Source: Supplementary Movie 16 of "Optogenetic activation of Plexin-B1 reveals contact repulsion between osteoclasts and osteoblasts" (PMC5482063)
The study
The authors build optoPlexin, a light-controlled version of the receptor Plexin-B1 (its intracellular domain fused to the plant photoreceptor Cry2). With a membrane-anchored partner, CIB-CAAX, it is designed to be switched on by blue light at a chosen place in a cell. They use it to study how Plexin-B1 signalling affects the shape and movement of osteoblastic cells.

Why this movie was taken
It follows myosin II in a living MC3T3-E1 cell (mouse osteoblastic line) during local activation. TIRF microscopy shows fluorescence close to the coverslip. Left: mVenus-optoPlexin in false colour (scale 1.0 to 8.0, violet low, red high). Right: mCherry-tagged myosin regulatory light chain (Myo-RLC) in inverted grey, darker meaning more signal; immobilised signal is used as an indicator of myosin II activation. The magenta circle on the right presumably marks the 440 nm illumination spot, 5 µm wide in the paper's local activations. The clock, read as min:s, runs from -01:40 to 08:20, about 10 s per frame; zero is presumably light onset. Scale bar probably 10 µm, as in the matching figure.

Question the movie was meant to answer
Does the distribution of myosin light chain, or the cell's outline, change during local illumination, and if so where and when?

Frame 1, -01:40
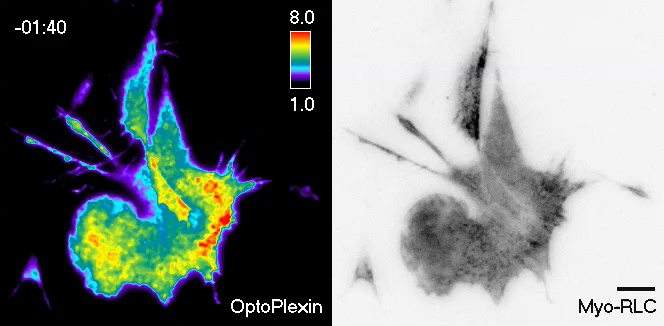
This osteoblastic cell carries a Plexin-B1 signalling domain that light can bring to the membrane. In the dark, Cry2-linked optoPlexin should be mostly cytosolic; blue light makes Cry2 bind membrane-anchored CIB-CAAX and can also cluster it. Natural Plexin-B1, bound by Sema4D, recruits RhoGEFs such as PDZ-RhoGEF and LARG. RhoA and ROCK then favour light-chain phosphorylation, so myosin II assembles into filaments and pulls on actin. Plexin's GAP domain also acts on Ras-family GTPases, which can weaken integrin adhesion, so a retreating edge alone would not prove contraction. The experiment asks whether local recruitment makes Myo-RLC accumulate, and whether that stays local.

The cell is now at baseline, with no illumination circle shown. It is well spread and already polarised, with a broad rounded lobe, a tapering process and an opposite margin bearing thin spikes, probably filopodia or retraction fibres. OptoPlexin signal is already uneven and strongest near the spiky margin; because TIRF also captures cytosol just above the membrane, this need not mean recruitment. Myo-RLC is largely diffuse, but denser and speckled at that margin and in parts of the lobe, suggesting some assembled myosin before stimulation. The elongated, myosin-rich body beside the process is probably a neighbouring cell, and could serve as an unilluminated comparison.

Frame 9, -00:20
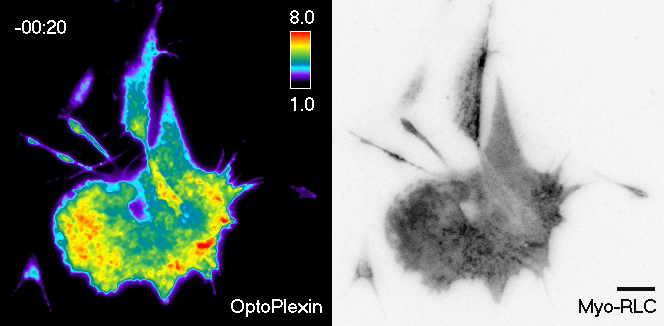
The cell is still advancing at its rounded lobe before light onset, so this lobe is a working leading edge. Its outer margin moves outward by roughly 4 µm in 80 s (if the bar is 10 µm), while the spiky margin opposite barely shifts. The likely driver is Rac- and Arp2/3-dependent actin assembly, though actin is not labelled here. The lobe also spreads across the cleft toward the base of the tapering process, closing its mouth and leaving a small low-signal pocket. Touching or overlapping membranes could produce this as well as fusion. From about -00:40 its lower flank, away from the cleft, starts to draw in, by 1–2 µm so far, so the lobe is turning and beginning to narrow without any stimulus.

Myo-RLC speckles become clearer and more numerous behind the lobe, while its outermost rim stays paler. This suggests myosin assembling where protrusive actin gives way to contractile actin. OptoPlexin signal also rises in the lobe and weakens along parts of the spiky margin, but without stimulation this may reflect thickness or closer substrate contact. Any light effect must therefore be judged against an already protruding, myosin-remodelling cell.

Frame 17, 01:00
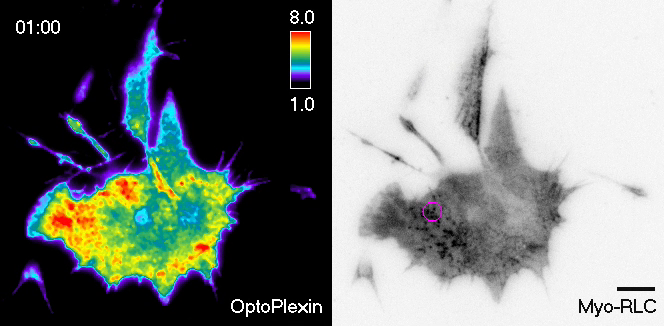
Light is now on, and myosin begins reorganising within tens of seconds. OptoPlexin, already rising in the lobe before onset, climbs faster from 00:00 and peaks on the spot's leading-edge side at about 00:20–00:40; a second rich patch forms by the closing cleft around 00:50. Activated Cry2-CIB complexes probably diffuse or receive scattered light, though a thinner cleft or closer membrane contact could also raise TIRF signal.

Myo-RLC coarsens into dark puncta inside the spot, where its level rises about 15%, and across the base of the lobe, consistent with RhoA-ROCK signalling immobilising myosin filaments. Puncta near the spot were sparse until onset; those at the base were already multiplying, so light may only add to that trend there. The spiky margin fades and the neighbouring cell shows no gain, which favours a regional response.

The outline responds unevenly. The upper flank begins to give way after onset, but the lower one simply continues its earlier retreat at about the same pace, so that part cannot be credited to light. The tip advances about 7 µm as a narrow fan with a paler Myo-RLC rim, so actin assembly probably still drives that front. In other cells, light-recruited PDZ-RhoGEF can itself cause protrusion through Cdc42 (PMC12113259), so plexin signalling might even contribute.

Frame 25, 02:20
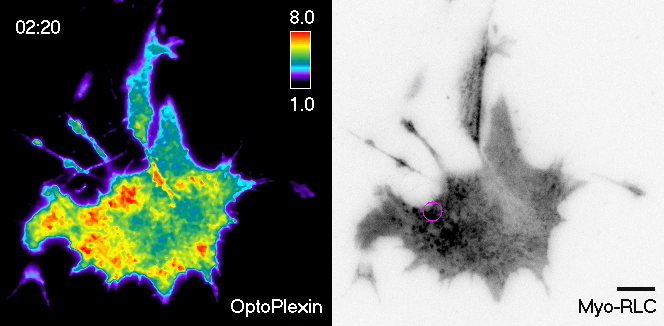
Contractile myosin now accumulates in the cell body around and behind the illuminated spot, and the base of the lobe cinches into a neck. Myo-RLC puncta thicken into dense clusters and spread toward the margin by the closing cleft, while the spiky margin, having already faded, changes little and the neighbouring cell shows no matching gain. RhoA-ROCK activity probably promotes this filament assembly. Retrograde flow from the lobe may also supply it; the far margin now loses too little signal to look like a main source.

OptoPlexin does not map onto myosin one-to-one. Its peak in the lobe subsides into scattered patches and the patch by the cleft persists, yet puncta keep building at the lobe's base rather than its tip. Myosin therefore probably integrates the signal over time and depends on local actin.

Both flanks retreat, the lower by about 3 µm, narrowing the neck by roughly a third. The tip slows to 1–2 µm of advance and hooks sideways, so protrusion persists but is weakening. At about 02:10 spikes on the opposite margin begin to fill out into small Myo-RLC-poor protrusions, before the lobe has retracted. The neighbouring cell starts its own fan slightly earlier, from about 01:40, so the two events cannot yet be assigned to the light.

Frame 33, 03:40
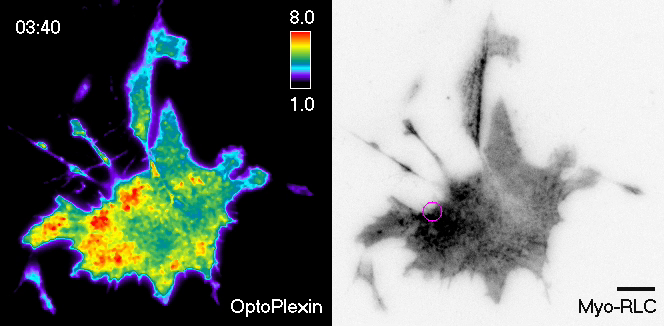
The lobe stops acting as a leading edge and begins to collapse. Its tip makes almost no net advance, the blunt front folds into a point, and the lobe's outer part loses roughly a third of its width, while the neck behind it changes little. Contraction at the lobe's base probably now outpaces actin assembly at the front, although weakened adhesion could also let the flanks give way.

Behind this, Myo-RLC puncta merge into a nearly continuous dense zone on the cell-body side of the illuminated spot, as expected if myosin filaments are being pulled together into a contractile network. Inside the spot itself myosin falls again as the retreating margin reaches it, so the response has shifted inward from the light. OptoPlexin in the lobe briefly re-brightens around 02:40–03:00, then fades, while patches beside the spot strengthen. The sharply bounded optoPlexin band running in from the contact with the neighbouring cell shrinks from about 12 to 5 µm; it is probably an overlap or close contact being withdrawn rather than light-driven recruitment.

On the opposite side, the two spikes that began filling out at about 02:10 become broad, Myo-RLC-poor fans, probably actin-driven, together covering about three times their earlier area. Contraction on the lobe side may be reversing polarity, but the neighbouring cell's fan expands by a similar factor, so spontaneous protrusion remains possible.

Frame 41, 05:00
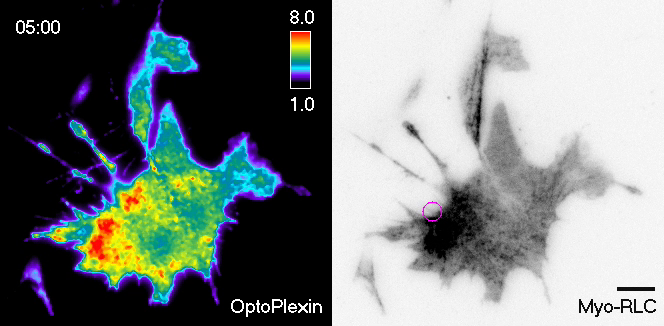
The cell now retracts on its illuminated side and spreads on the opposite one, so the original leading edge is becoming a rear. The lobe collapses into a narrow spike, its tip withdrawing about 3 µm, and the sides leave fine projections that are probably retraction fibres. The margin also recedes past the illuminated spot, which now straddles the edge. Dark Myo-RLC puncta appear to shift inward along the shrinking lobe, while the dense zone beside the spot becomes more compact, as expected if myosin filaments are drawn together by their own contraction. OptoPlexin concentrates in the same region and fades from the lobe, which may partly reflect lost substrate contact.

Opposite, the two fans merge between about 04:10 and 04:50 into one Myo-RLC-poor lamella, then keep advancing. Faint myosin-bearing strands line up behind it, possibly coupling front to body. This strengthens the case for polarity reversal, but the neighbouring cell's fan also grows about 3 µm, so protrusion alone is not proof.

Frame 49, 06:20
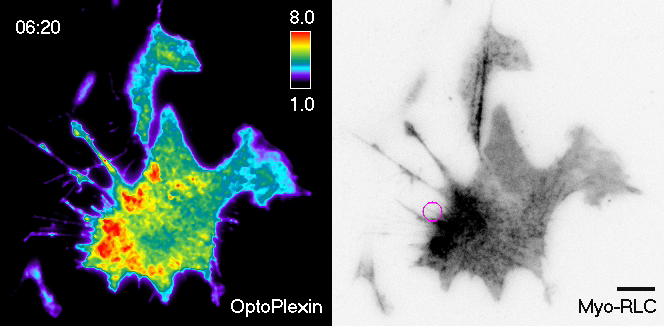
The cell completes collapse of its original leading lobe. The thick, Myo-RLC-rich part moves inward about 9 µm in 80 s, fairly steadily, while a thin fibre stays pinned near the former tip and fades. That fibre and several others are best read as retraction fibres, so some attachments hold while the cytoplasm withdraws. This suits contractile pulling better than wholesale detachment, though weakened adhesion elsewhere could help.

The illuminated spot now lies mostly off the cell body, yet Myo-RLC remains dense just inside the new margin. Activated complexes may persist or spread inward, or light may still reach the edge and fibres. OptoPlexin stays high there, with another patch strengthening near the closed cleft.

Opposite, the Myo-RLC-poor lamella advances roughly 4 µm, filling in around an existing spike, while strands behind it extend forward. The neighbouring cell's fan grows only about 1 µm, strengthening the polarity-reversal reading. However, its myosin bundles sharpen too, so it is an imperfect control.

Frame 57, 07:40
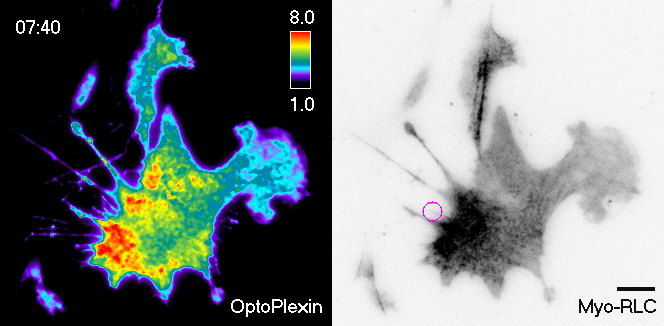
The cell's polarity reversal is now consolidating: it retracts more slowly on the illuminated side while its new front keeps spreading. With the old lobe gone, the margin there draws in only about another 2 µm. Dense Myo-RLC persists inside it, and optoPlexin stays concentrated nearby, so activation probably continues although the spot now covers mainly fibres. Several retraction fibres thin, yet the longest remain pinned, so some attachments still resist the pull.

Opposite, the lamella rounds out by about 4–5 µm between former spikes, absorbing the pointed one, and a lower lobe pushes out by a similar distance. Its pale Myo-RLC suits actin-driven spreading, although a thin lamella also dims both labels. Myosin strands still link its base to the body.

The neighbouring cell's fan now shrinks by about 2 µm and becomes ragged, so a shared spreading stimulus explains the reversal less well. The cell's outline as a whole shifts toward the new front, its centroid moving about 3 µm in 80 s. The tapering process and lower spikes hold their places, however, and the nucleus is not visible, so area is being exchanged from old front to new; whether the body itself is migrating remains undecided.

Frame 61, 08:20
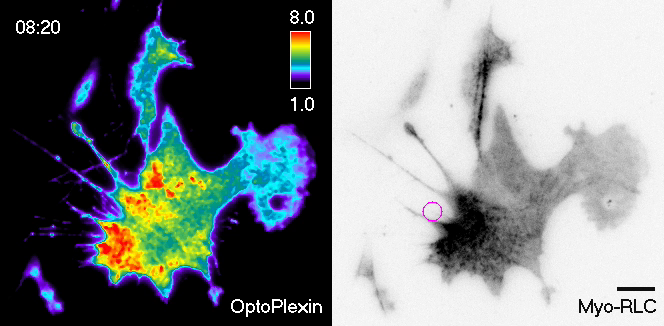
The cell keeps its reversed polarity to the end, with the new front still spreading while the illuminated side almost stops retracting. The lamella advances about 2 µm along its outer edge in 40 s. Between 07:40 and 08:00 its main sheet and lower lobe join around a notch, first through a very faint bridge, enclosing a small low-signal gap. A fixed speck sits there, so the membrane probably flows around an obstacle or lifts over it, out of TIRF range. The lamella stays poor in Myo-RLC, as expected if actin assembly drives it.

Dense Myo-RLC holds its place beside the light, and the long fibres stay pinned, so tension and remaining adhesions may be near balance. OptoPlexin strengthens at the closed cleft without matching myosin, again showing that its level alone does not set myosin assembly.

Overall, myosin gathers regionally within a minute or so, before the lobe collapses and the opposite side spreads, and the outline's centroid then moves some 13 µm away from the original front. That order supports contraction-led repolarisation. However, one flank was already retreating and base myosin already building before light, so one cell cannot exclude lost adhesion or spontaneous turning.

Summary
OptoPlexin is designed to bring Plexin-B1 signalling to the membrane under blue light. The expected route, not imaged here, runs through RhoGEFs, RhoA and ROCK to myosin II filaments that pull on actin. At -01:40 the cell was already polarised, with a broad lobe that kept advancing before light onset and a spiky margin opposite; from about -00:40 the lobe's lower flank was already drawing in. By 01:00 Myo-RLC had coarsened into puncta in and around the spot, and optoPlexin was high in the lobe, whose tip was still advancing. By 02:20 the puncta were denser, the lobe's base had narrowed, and spikes opposite had begun to fill out. The tip stalled by 03:40 as those spikes widened into fans. The lobe then collapsed, withdrawing its thick part by about 9 µm between 05:00 and 06:20 and leaving pinned retraction fibres. By 08:20 dense Myo-RLC lay inside the retracted edge, and a broad, Myo-RLC-poor lamella had spread opposite. The outline's centroid, which had drifted toward the old lobe, moved back past its start by 08:20, about 13 µm in all from 01:00. Other landmarks stayed put, so polarity reversed without proof of whole-cell migration.

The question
Yes, both change. Myo-RLC gathers in and around the spot within about a minute (01:00), and by 03:40 forms a nearly continuous dense zone on the spot's cell-body side that persists to 08:20. The response is regional and shifts inward, falling within the spot itself once the margin recedes. In the outline, the upper flank gives way after onset, but the lower flank was retreating from about -00:40 and light did not visibly change its pace. The tip stalls by 03:40 and the lobe has collapsed by 06:20, while the opposite side spreads from about 02:10. The movie answers where and when clearly, but cause only partly. Speckles at the lobe's base were multiplying before light, there is one cell and no light-only control, and changing substrate contact alters TIRF signal. Myosin activation is inferred, and lost adhesion could contribute.

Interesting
First, the margin opposite the light starts spreading at about 02:10, before the lobe retracts. Contraction may relieve competition for protrusive factors or lower membrane tension. I am only moderately sure the two are linked, since a neighbouring cell began its own fan slightly earlier, then shrank. Rac and tension sensors, with ROCK inhibition and repeated trials at different sites, would test this.

Second, optoPlexin and Myo-RLC do not match: the lobe tip at 01:00 and the closed cleft at 08:20 are rich in optoPlexin without equal myosin. Local actin or GEF supply may limit the response, or close contact may raise the optoPlexin signal. The mismatch is clear, its cause uncertain. RhoA and actin reporters plus a membrane reference would help.

Third, dense myosin persists after the edge withdraws past the spot (06:20 to 08:20). Active complexes may persist, contraction may sustain itself, or stray light may still arrive. I cannot rank these. Switching the light off, or tracking the spot with the edge, would separate them.

